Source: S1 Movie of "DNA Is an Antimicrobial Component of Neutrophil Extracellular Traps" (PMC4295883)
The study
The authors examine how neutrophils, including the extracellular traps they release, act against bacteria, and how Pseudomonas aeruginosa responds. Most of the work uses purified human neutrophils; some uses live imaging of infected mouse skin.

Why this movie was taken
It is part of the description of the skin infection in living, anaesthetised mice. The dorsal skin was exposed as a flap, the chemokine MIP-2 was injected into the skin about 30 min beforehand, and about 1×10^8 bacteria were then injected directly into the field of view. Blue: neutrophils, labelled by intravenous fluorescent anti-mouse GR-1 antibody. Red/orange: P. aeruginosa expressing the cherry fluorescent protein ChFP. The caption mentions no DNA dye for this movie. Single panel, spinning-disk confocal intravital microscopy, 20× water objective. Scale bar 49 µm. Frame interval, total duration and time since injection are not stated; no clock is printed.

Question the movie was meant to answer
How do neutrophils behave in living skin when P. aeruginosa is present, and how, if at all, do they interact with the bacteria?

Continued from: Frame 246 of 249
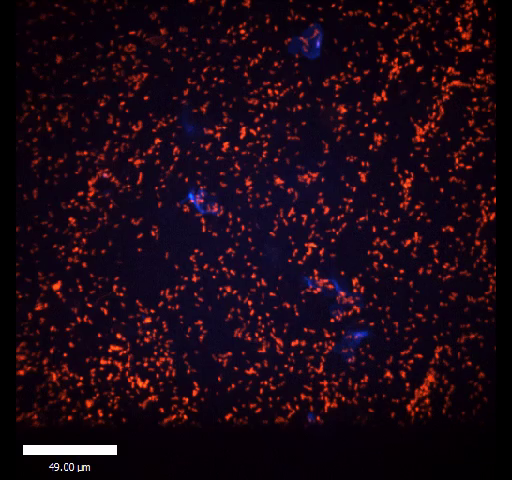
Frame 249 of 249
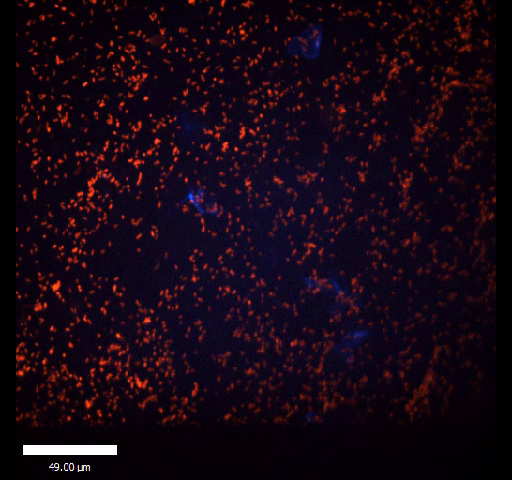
The neutrophils end the movie still in contact with bacteria and without visible crawling, while the skin tilts gradually over these last frames. ChFP rods toward the lower right blur as those across the upper left stay sharp, in unchanged patterns, so this is neither killing nor regrowth. The pair and lowest cell dim along with their rods but keep their outlines, which argues against lysis. The off-plane neutrophil fades further and no new cell comes into view, so the plane has probably moved to the opposite side of the bacterial layer from that cell.

Over the whole movie, these neutrophils behave as polarised cells that extend, retract, steer and handle nearby *P. aeruginosa*. Relative to the tissue they moved only about 4–22 µm, the uppermost least and the pair's left-hand cell most, and the left central cell turned by roughly a right angle. Rods rearranging in the pair and uppermost cell favour phagocytosis or tight binding, but closed phagosomes and killing are unproven.

Most bacteria remain in place, with a small swimming minority, and there is no visible wider clearance. No trap was identified, though without a DNA dye one could have been missed.

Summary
Recruited neutrophils in living skin crawl, steer and handle *P. aeruginosa* within reach, while most of the bacteria stay fixed and a small minority swims. In other work, actin pushes the neutrophil front forward and RhoA-driven myosin contraction retracts the uropod (PMC3808352); the shapes here fit that cycle. In frames 1–54 the already polarised cells extend dim lobes and trail GR-1-bright rears and thin strands. Between frames 117 and 158 the pair's left-hand cell spreads over a wedged rod cluster, which becomes redistributed along it. From about frame 184 its partner sends a knob, then a lobe, over further rods. Between frames 100 and 222 the left central cell grows a second front, withdraws the first and turns by roughly a right angle.

Relative to the tissue, the five neutrophils shifted about 4–22 µm, roughly one cell length or less. With no frame interval, this gives no speed. The abrupt dimmings (frames 89, 118–123, 159, 187–191 and 244–245) came with the rod pattern intact and reversed at least partly, so they reflect skin moving in depth, not killing. By the end most rods remain, without visible wider clearance.

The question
The movie answers this partly. It clearly shows that neutrophils in infected skin are polarised, crawl slowly relative to the frame interval, extend and retract, and contact bacteria (frames 1, 54, 88, 158 and 222). Interaction probably includes phagocytosis: ChFP rods stay with moving cells (frames 1–54), rearrange in the pair (frames 123–158), become ringed by membrane in its right-hand cell (frames 162–191), and remain crisp in the left central cell while free neighbours blur (frame 191). ChFP-positive area within the left central cell's outline rises by about a third between frames 186 and 246. Surface binding or overlap in depth remains possible, because closed phagosomes are not resolved. Killing is not shown. No extracellular trap is seen, but without a DNA dye the movie cannot exclude one, and a GR-1 strand alone (frame 245) cannot identify one.

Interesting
1. A minority of bacteria swim. Curved, single-frame ChFP streaks about 6–10 µm long recur through the movie (for example frames 16, 89, 158 and 162), some beside neutrophils, yet no swimmer is seen being caught. High confidence that some bacteria move; that it is flagellar swimming is inferred. Test with faster imaging and flagellum-deficient mutants.

2. The left central neutrophil turns by making a second front beside rods and withdrawing the first (frames 100–222). Bacteria, a neighbouring neutrophil or matrix could steer it. The turn is clear; the cue is unknown. Its neighbour, the pair's left-hand cell, moves in the same direction as its partner until their outlines merge, which could be LTB4 relay or a shared target; low confidence, one pair. Test by tracking many cells with LTB4 receptor blockade.

3. Both cells of the pair keep thin rear strands: the right-hand cell's stays at one spot from frame 8, while it moves on, until it fades around frames 190–206, and the left-hand cell's stretches, then shortens late. They could be uropods slow to detach, and might leave membrane behind. The strands are clear; their cause is uncertain. Test with a membrane reporter, collagen imaging and integrin blockade.

4. Most rods barely move, and the off-plane neutrophil lacks clear ChFP spots (frames 191 and 245). Bacteria may be trapped in a thin layer opened by injection, limiting which neutrophils meet them. High confidence in immobility of most rods, lower in the layer. Test with z-stacks and beads.

